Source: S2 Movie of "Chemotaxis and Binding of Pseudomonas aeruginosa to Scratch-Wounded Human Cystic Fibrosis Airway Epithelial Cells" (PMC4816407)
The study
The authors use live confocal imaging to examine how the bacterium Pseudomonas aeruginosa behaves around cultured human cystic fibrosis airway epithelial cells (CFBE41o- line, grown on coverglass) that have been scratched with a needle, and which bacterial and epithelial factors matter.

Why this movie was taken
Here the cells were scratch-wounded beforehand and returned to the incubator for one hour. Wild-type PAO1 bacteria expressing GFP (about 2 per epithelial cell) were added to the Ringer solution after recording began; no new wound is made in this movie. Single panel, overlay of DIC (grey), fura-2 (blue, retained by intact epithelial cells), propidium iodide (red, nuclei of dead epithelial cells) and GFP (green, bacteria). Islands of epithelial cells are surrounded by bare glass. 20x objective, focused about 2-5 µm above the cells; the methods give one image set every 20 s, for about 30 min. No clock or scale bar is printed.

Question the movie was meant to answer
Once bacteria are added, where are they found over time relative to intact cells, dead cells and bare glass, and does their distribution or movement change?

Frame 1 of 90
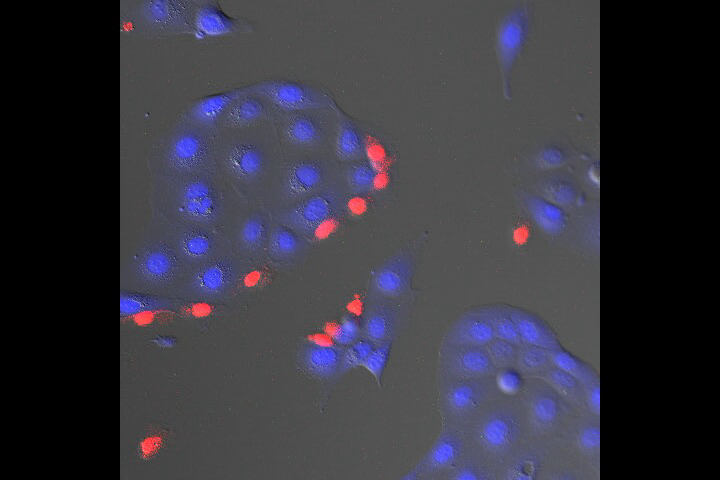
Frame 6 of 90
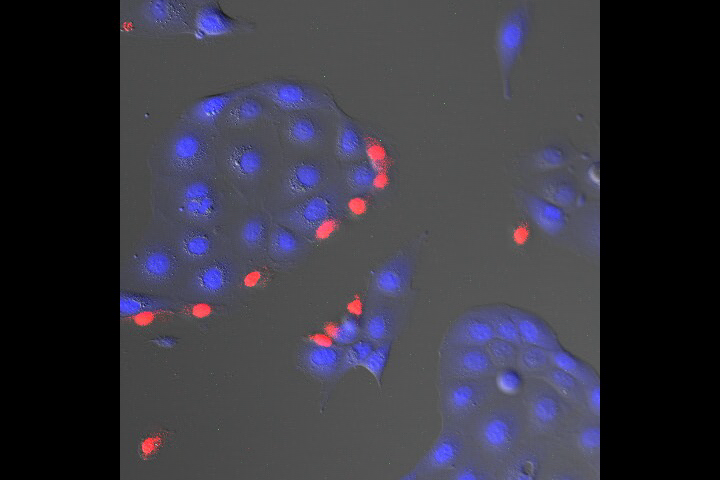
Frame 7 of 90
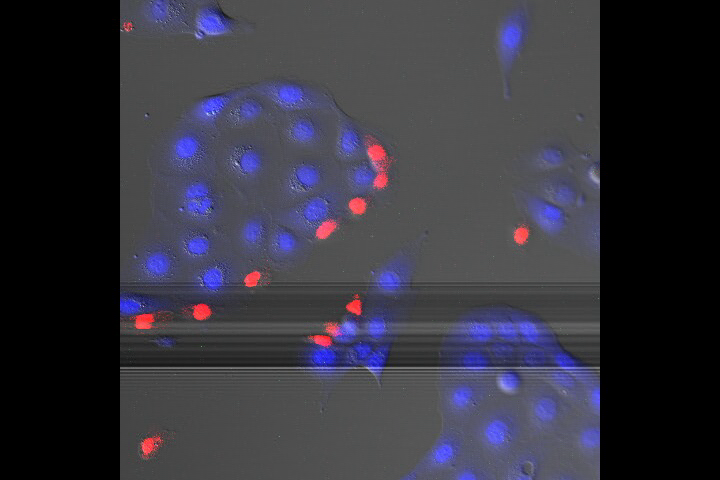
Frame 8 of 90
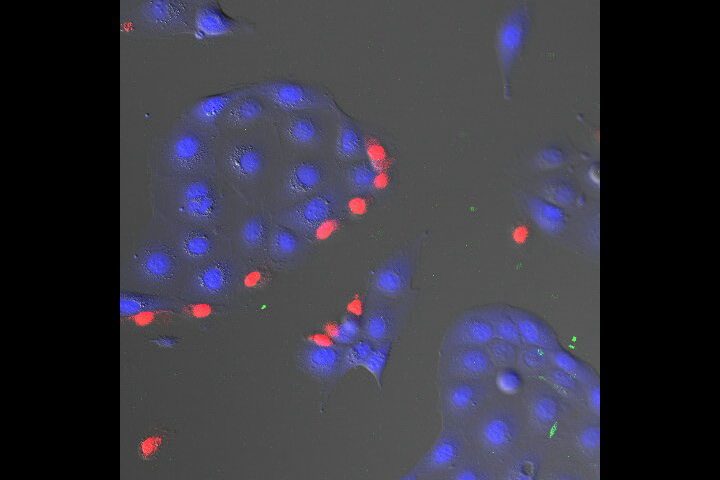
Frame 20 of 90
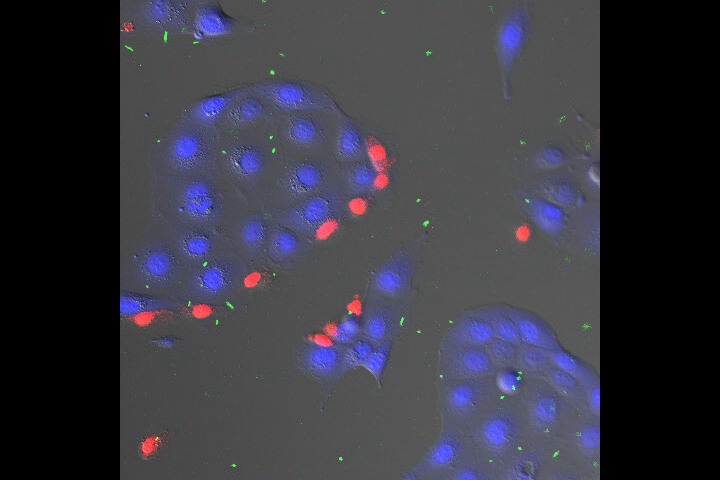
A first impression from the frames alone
A propidium iodide-positive corpse travels steadily to a living neighbour. Seen: the dead nucleus moves in one direction, by nearly its own width over about 30 min, and ends at the margin of the nearest living cell. That cell barely moves, and the corpse alone on glass elsewhere stays put, so stage drift or flow from the addition is unlikely. The motion continues across the whole recording and shows no step at the presumed bacterial addition. A dead cell cannot crawl, so an outside force is needed. Inference: the living cell reels it in through a retraction fibre, remaining junctions or a thin lamellipodium not resolved here, perhaps to clear it. Established: epithelial cells can engulf dead neighbours. Passive recoil of a stretched tether is the main alternative.

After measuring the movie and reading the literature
A dead cell moves toward its living neighbour
In one movie, one dead cell on glass moved about 10 micrometres in a nearly straight line, with pauses and backward slips, until it met the body of the living cell beside it; a pull from that cell's thin edge is likely but was not tested.

One dead cell of ten tracked in this movie travels to a living neighbour; the cause was not tested, because nothing here labels actin or membrane or perturbs either cell. At the edge of a small living group the corpse's centre moves 13 px, about 10 um or three-quarters of its diameter, in a nearly straight line. A lone corpse, the glass background and the neighbour's nucleus stay within about 0.7 px, excluding stage drift and migration of the group. The stained area shrinks, but both edges advance and four thresholds agree.

The first reading needs correction. The motion is not steady: the corpse is still until about frame 13, then advances in three strokes with two backward slips. The slips survive every threshold and are not shared by eight other dead nuclei. Against this, a late onset hardly improves a fit to the whole trace, and position correlates weakly with area (-0.37). Movement begins about two minutes after the addition artefact, so one event cannot show independence from it. Nor does the corpse begin isolated: averaged DIC shows a thin margin apparently running to it, and a faint edge retracting beside it. What closes is the gap to the thick cell body.

The likeliest account is that the living cell's margin holds the corpse and draws it in, sometimes losing grip. Reversals argue against simple tether recoil, but stepwise tearing of the corpse's shrinking skirt could imitate them. Only the lamella patch bordering the corpse moves inward, and that patch is easily contaminated; two others do not. Straightness and few nearby bacteria argue against flow or pushing. Engulfment is not seen.

No repeat was confirmed in three testable movies. In S3 a corpse beside dying cells stays put, one case against one. Some PI objects in S1 and S3 gave large but poorly matched shifts that I did not track, so these are not clean negatives. S4 and S5 contain only bacteria.

The passages read in the source paper do not mention the movement, though Fig 2A, the figure made from this movie, shows the corpse before and after. The ingredients are known: actin flow carries beads inward, several-fold faster; epithelial cells extend protrusions over and engulf dead cells carrying P. aeruginosa; bronchial cells internalise necrotic ones. Nine searches found no tracked epithelial hauling of a corpse, which is weak evidence of novelty. I score it a real, single, modest case of familiar behaviour.

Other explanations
1. Shrinkage of the corpse's own skirt or of a remaining junctional tether, about 0.25. For: PI area shrinks; the retracting web could belong to the corpse; most of the lamella does not flow. Against: no deceleration and two reversals, where passive recoil should decay, unless attachments break stepwise.
2. Flow, convection or bacteria nudging a loose corpse, about 0.1. For: movement starts about 2 min after addition. Against: sideways wander about 1 px or less, movement lasts 25 min, bacteria within 20 px are mostly 0, maximum 3.
3. Drift, focus or segmentation artefact, <0.03: fixed references and four thresholds. Detrended position does correlate weakly with area (-0.37) and PI intensity (-0.21), so part of the slips could be shape or focus change.
4. Migration of the living group, about 0.02: neighbour nucleus moves <0.7 px.
Early engulfment is a sub-case of the leading reading and cannot be told apart here.

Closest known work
Nearest opened: PMC5158079 (passages): MDCK epithelial cells extend protrusions over dead extruded cells and engulf them with attached P. aeruginosa; it cites the source paper. Same: living epithelium, dead cell, same bacterium. Differs: passages read show no tracked pulling of a corpse across glass.
PMC5299216 (opened, passages): beads at a fibroblast lamellipodium edge carried toward the nucleus with actin flow at 46.6 nm/s. Differs: 1 um bead, faster, mechanism tested.
PMC6695441 (opened, passages): 21 normal tissue lines, including BEAS-2B bronchial cells, internalise heat-killed necrotic cells; endpoint counts, no transport in passages read.
PMC13522565 (opened, abstract opening and one methods passage): force transmission in zebrafish epithelial clearance of apoptotic cells; its results were not read.
Search-result openings only: PMC3791455 (macrophage hook-and-shovel of surface bacteria), PMC7448217 (airway epithelium ingests apoptotic cells).
Left as new: only the tracked, intermittent movement of one necrotic cell to a live airway cell.

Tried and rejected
Stage drift (references fixed); threshold artefact (four thresholds agree); shared jitter as cause of slips (no correlation with eight nuclei); bacterial pushing (few nearby); migration of the living group. Generality across corpses: 1 of 10. A regular period (~25 frames in the spectrum) is not claimed, with only about three cycles. Fura edge at low thresholds is contaminated late by the corpse, so higher thresholds and offset lines were used. Lamella flow as direct proof of pulling failed in two of three patches. Missing: frame-by-frame tracking of the poorly matched PI objects in S1 and S3.

